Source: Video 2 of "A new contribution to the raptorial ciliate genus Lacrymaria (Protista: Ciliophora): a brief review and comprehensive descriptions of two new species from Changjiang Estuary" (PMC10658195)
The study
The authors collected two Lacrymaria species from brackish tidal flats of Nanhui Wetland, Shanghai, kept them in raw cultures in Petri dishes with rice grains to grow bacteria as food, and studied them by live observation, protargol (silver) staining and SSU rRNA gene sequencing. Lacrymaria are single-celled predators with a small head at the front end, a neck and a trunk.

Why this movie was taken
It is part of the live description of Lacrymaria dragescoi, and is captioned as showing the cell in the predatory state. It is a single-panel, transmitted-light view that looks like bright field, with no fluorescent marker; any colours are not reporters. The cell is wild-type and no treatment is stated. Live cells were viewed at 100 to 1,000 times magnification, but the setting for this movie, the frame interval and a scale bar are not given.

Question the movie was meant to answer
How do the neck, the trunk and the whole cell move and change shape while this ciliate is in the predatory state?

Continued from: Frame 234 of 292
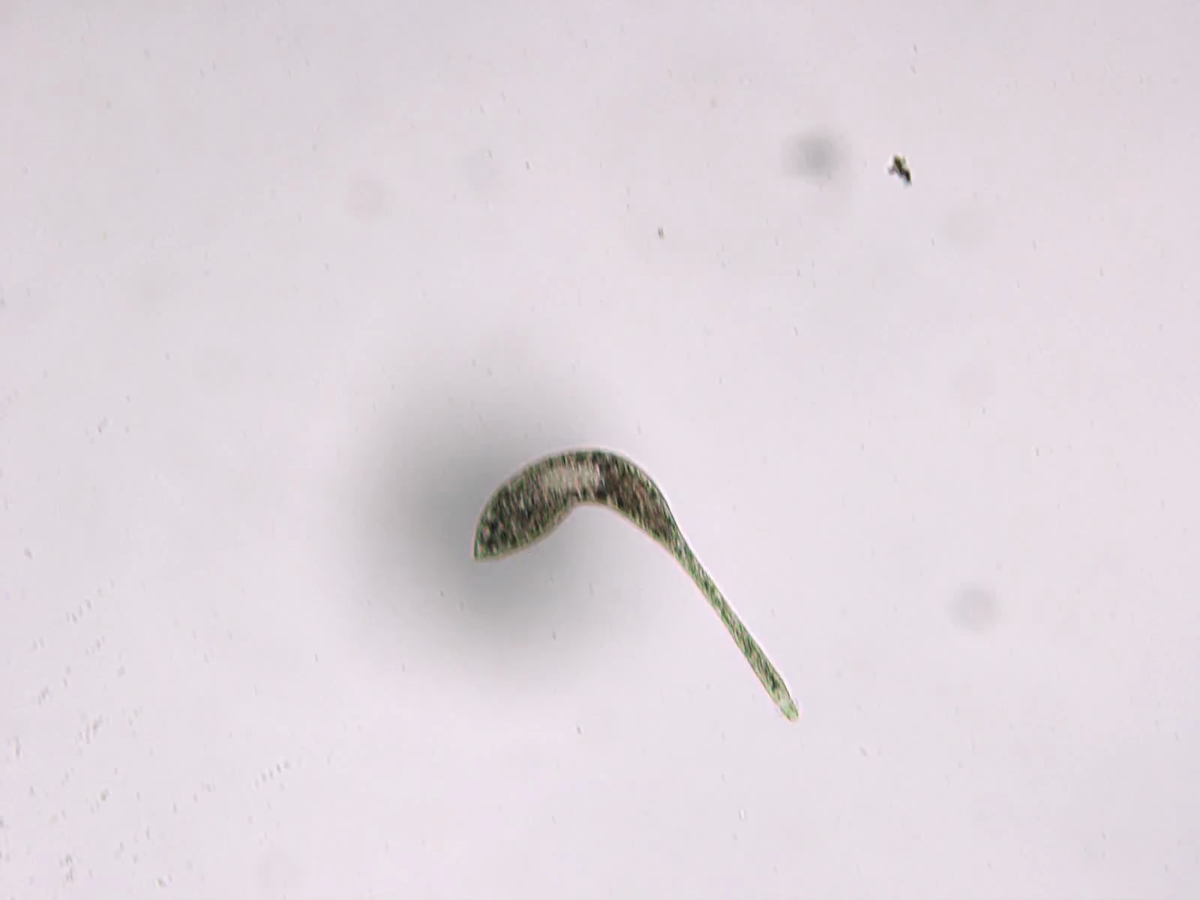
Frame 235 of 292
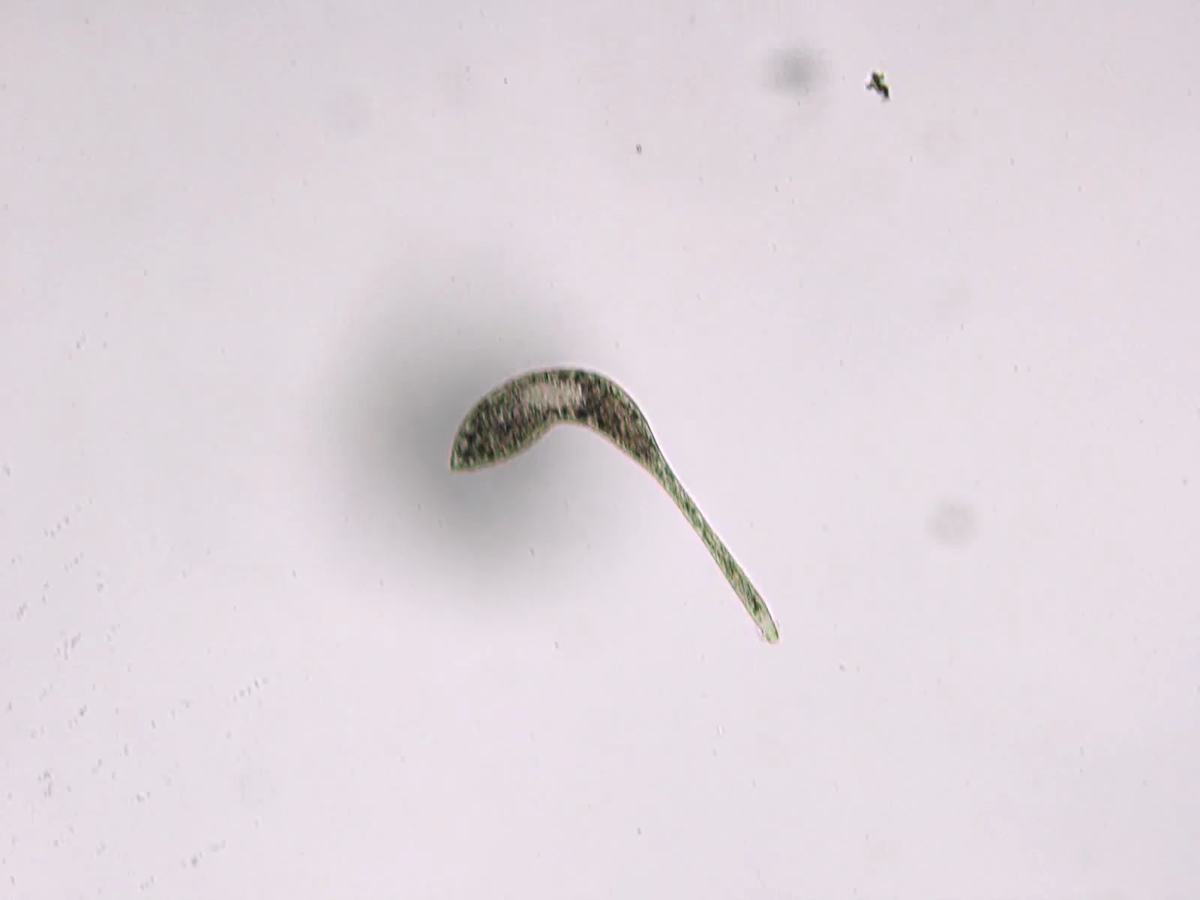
The cell keeps gliding slowly along its own curve, with trunk and neck following the bend rather than swinging as a rigid body. Nearly all the apparent displacement is re-centring of the view. Relative to debris, head and rear each advance only about a fortieth of a trunk length, close to the measurement limit. They move in nearly opposite directions, the rear up into the arch and the head out along the neck, while the top of the arch hardly shifts. A rigid turn or passive drift would not readily give that pattern, so it modestly supports my last note's bent-path reading.

Forward-beating head and trunk cilia probably share the work, with a flexible cortex letting the trunk pass through the bend. The neck keeps its length, width and heading within error, so there is no sign of contractile-fibre shortening. The head touches nothing visible, so the follow phase of searching continues.

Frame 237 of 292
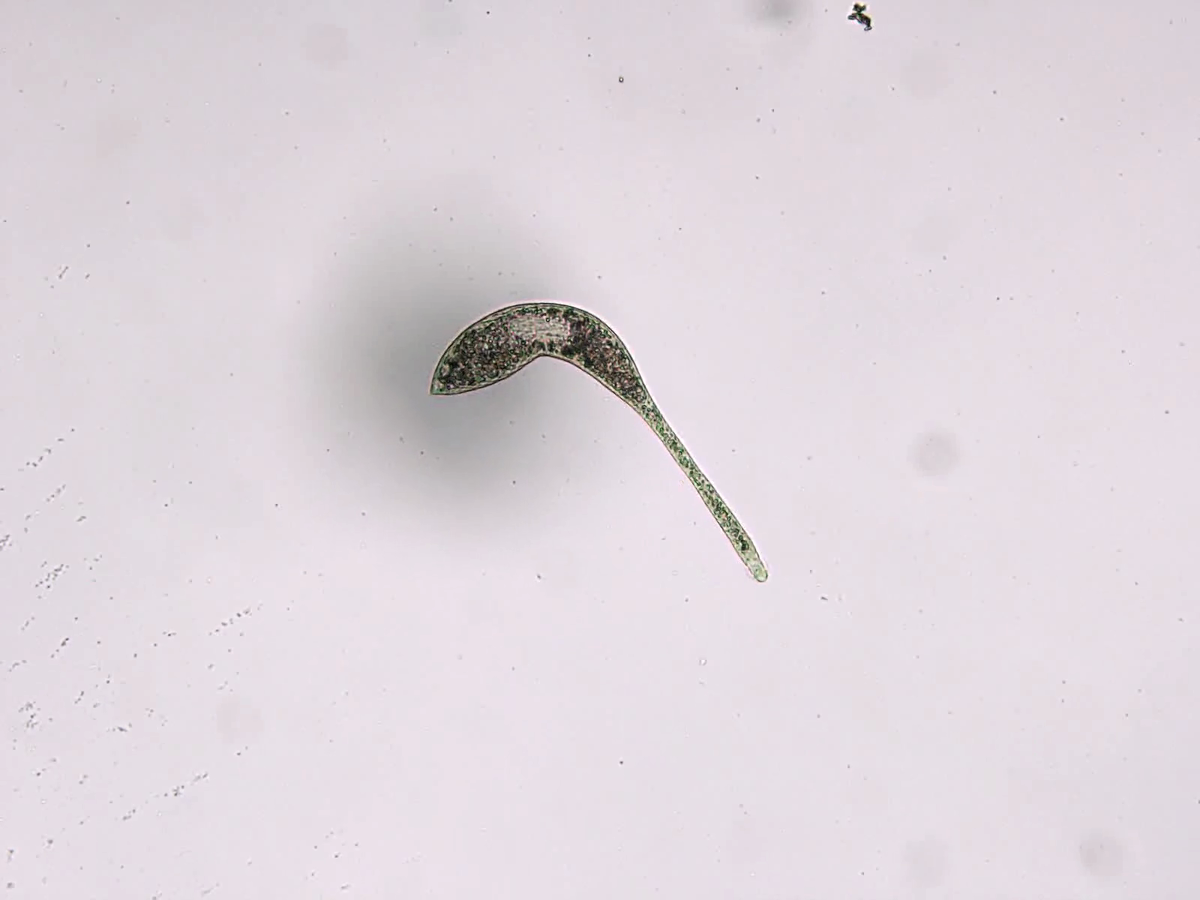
The cell continues its slow, curved glide with no new turn or retraction. Relative to debris, the head advances about a twentieth of a trunk length and the rear perhaps half that, near the measurement limit. The rear again moves up into the arch while the head moves out along the neck and the top of the arch holds, supporting travel along a bent path. Forward-beating cilia probably still drive it.

With motion blur gone, the notch in the trunk's inner edge beside the pale window is seen to have sharpened into a crease while the outer edge stays smooth. The cortex is probably buckled in compression there as the bend tightens locally. The lengthwise lines again cross the window, as ciliary rows would.

A dark granule keeps its distance behind the clear head, and the neck keeps its length within error, so neither contraction nor rapid cytoplasmic flow into the neck tip is evident. The head touches no visible prey.

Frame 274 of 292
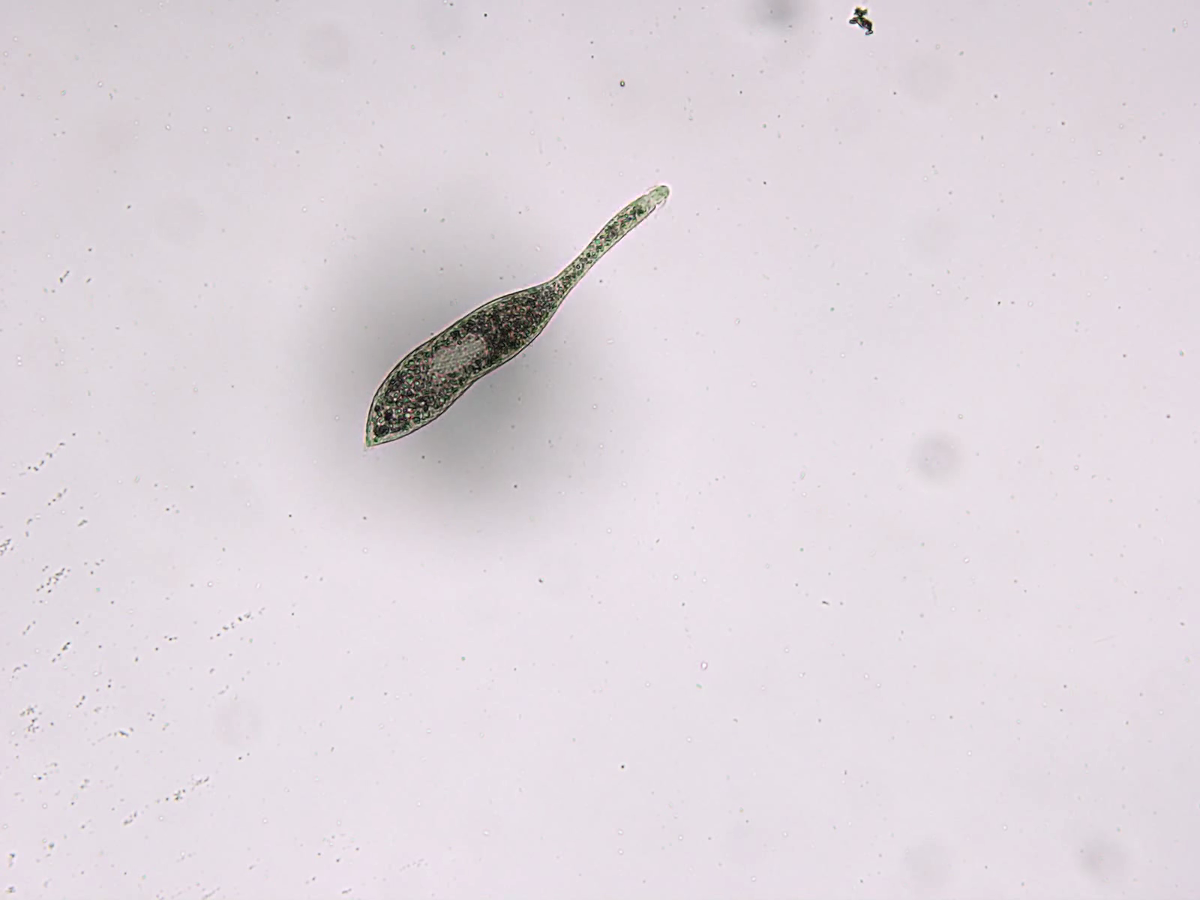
The cell abandons its curved glide and goes through two backing folds in quick succession, with a short rearward reach between them that it does not follow. The first fold bends the neck into an S and then a hook, while the rear slides back about a fifth of a trunk length relative to debris. The neck then reaches back alongside the trunk, its head pointing nearly opposite to the trunk's own axis, but to only about two-thirds of its starting length, as the rear creeps forward slightly. The head is pulled in again, swings forward and then back, the neck folds into a tight hairpin, and the rear backs farther. Finally the neck springs out in line with the trunk, nearly perpendicular to its starting course, but only about two-thirds to three-quarters of its starting length.

Reversed cilia and contractile fibres probably power both folds; forward-beating head cilia, perhaps helped by elastic recoil, reopen the neck. The trunk straightens and its sharp notch relaxes to a shallow hollow, so that crease was reversible. This final heading follows the trunk's axis, so the neck does not always choose a course the trunk must turn into. No prey contact is visible.

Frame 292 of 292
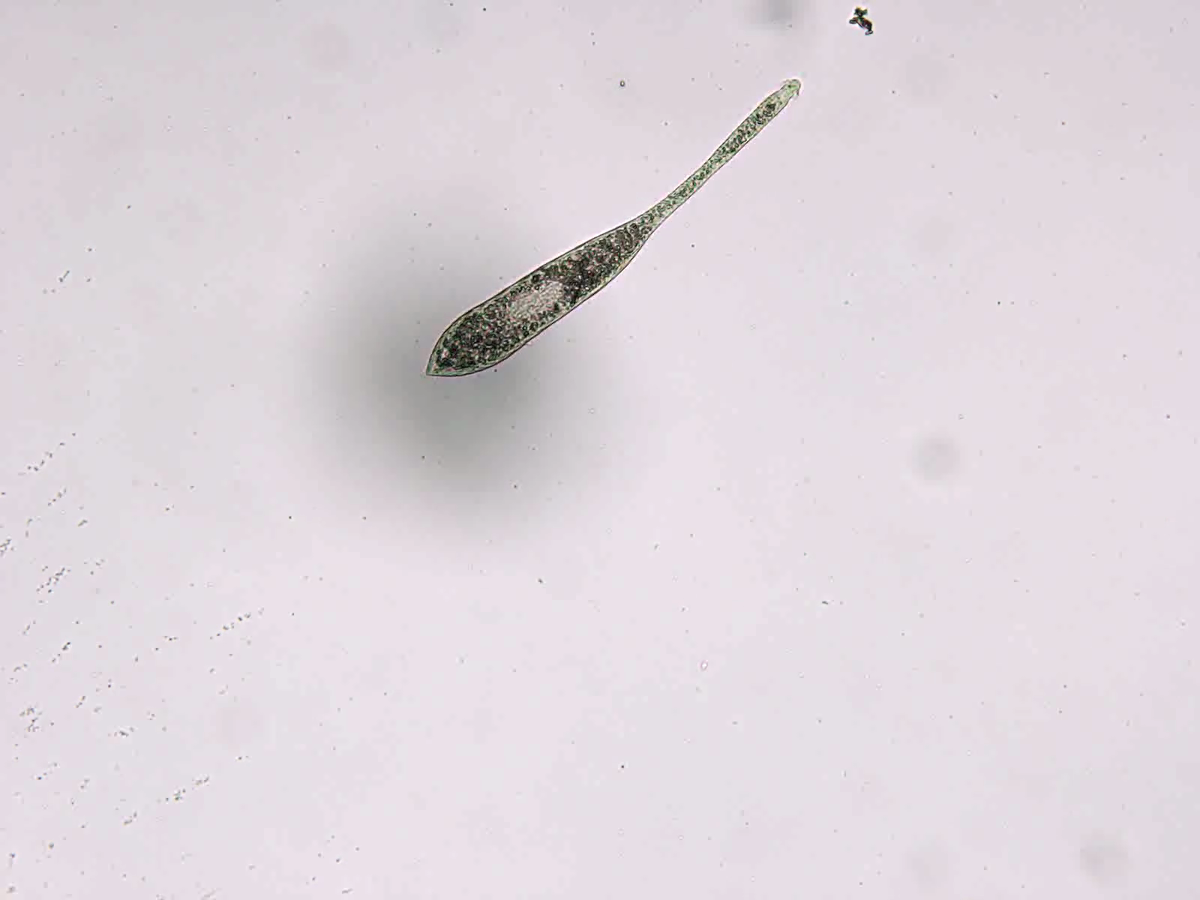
The cell turns its last retraction into another full search run, with head and trunk now advancing together, the head faster. Relative to debris, the rear barely moves at first, then glides steadily, covering more than a third of a trunk length. The head travels nearly twice as far, so the neck thins and regains over a third in length. Forward-beating head cilia probably keep pulling it out while trunk cilia push. The trunk's side hollow flattens, and its blunt shoulder slims into a smooth taper, again consistent with cytoplasm and surface passing into the neck.

The neck first veers slightly to one side, and the trunk swings a few degrees after it; the neck then curves back. My last note's in-line heading was therefore momentary, and the neck still leads. It ends pointing roughly at a dark, motionless clump, probably debris. The movie stops before contact, so it shows repeated searching but no capture.

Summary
This Lacrymaria cell hunts by repeatedly retracting, re-aiming and re-extending its neck, with its trunk often following. No frame interval is given, so times are frame numbers. It glided forward about a third of its length and began to retract by frame 31, then backed up, folded its neck and reached out anew by frame 43. A brief neck twitch (53 to 54) and two further folds followed, ending in a long reach by frame 132. It glided to about frame 157; a quick fold then reopened almost in line by frame 166. Larger turns came by frames 203 (about 50 degrees from the old course) and 231 (about 165 degrees), then a curved glide through frame 237. Two backing folds followed by frame 274, and a final run by frame 292.

Forward-beating head cilia probably pull the neck out while trunk cilia add thrust; reversed beating and contractile fibres probably drive retreat and shortening. Fine head cilia can be seen, but not their beat; trunk cilia, fibres and calcium were not visible, and that mechanism rests mainly on work in L. olor. No prey contact was seen.

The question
The movie answers this well for shape and movement. It clearly shows the neck thinning and lengthening during reaches (98 to 132, 274 to 292), and shortening, thickening and folding into S-bends or hooks (80, 98, 162, 203). Its length varies more than twofold, while the trunk stays within about a tenth of its usual length but bends, swells at the shoulder and follows the neck round curves (231 to 237). The head moves about four to five times faster in retractions than in glides, although the first frames of reopening are nearly as fast. The whole cell glides forward, backs up and turns. The neck usually leads, although frame 274 shows it momentarily extending along the trunk's axis. "Predatory state" here means searching: there is no strike, capture or swallowing. Without a scale or frame interval, absolute speeds and lengths cannot be given.

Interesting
1. The head's cilia change posture with the cycle. Fine cilia lie swept back along the sides of the head in reaches and glides (46 to 50, 142 to 154, 215 to 228, 292), even when it moves fast (109, 163 to 165), but are not seen there during retractions (30 to 33, 94 to 97, 158 to 160, 202 to 207). This is what a switch in beat direction would look like, triggering or accompanying each fold. Difference: fairly sure; reversal: moderate, since single beats are not resolved. Test with high-speed phase-contrast filming of the head together with calcium imaging.

2. The cell searches locally. Measured against the same dark clump, its rear moves only about half a trunk length, net, between frames 139 and 292, and ends on a similar heading despite large turns. This could be area-restricted search or chance. Displacement: fairly sure; purpose: unsure. Neither the folded head's direction nor the bend's side reliably gives the next heading: the head points the opposite way at 208 but the right way at 38 and 250, and the bend changes sides within a fold. Track many cells with and without prey or prey-conditioned water.

3. The shoulder swells as the neck shortens and slims as it extends (98, 132, 292), so it may be a local reservoir of cytoplasm and surface. Across straight-necked frames, the shoulder is about 15% narrower when the neck is longest than when it is partly drawn in, whereas the rear of the trunk changes only about 5%. Moderate confidence in the correlation, from one cell; transfer is inferred. Test with granule tracking, a membrane dye and three-dimensional volume measurements.

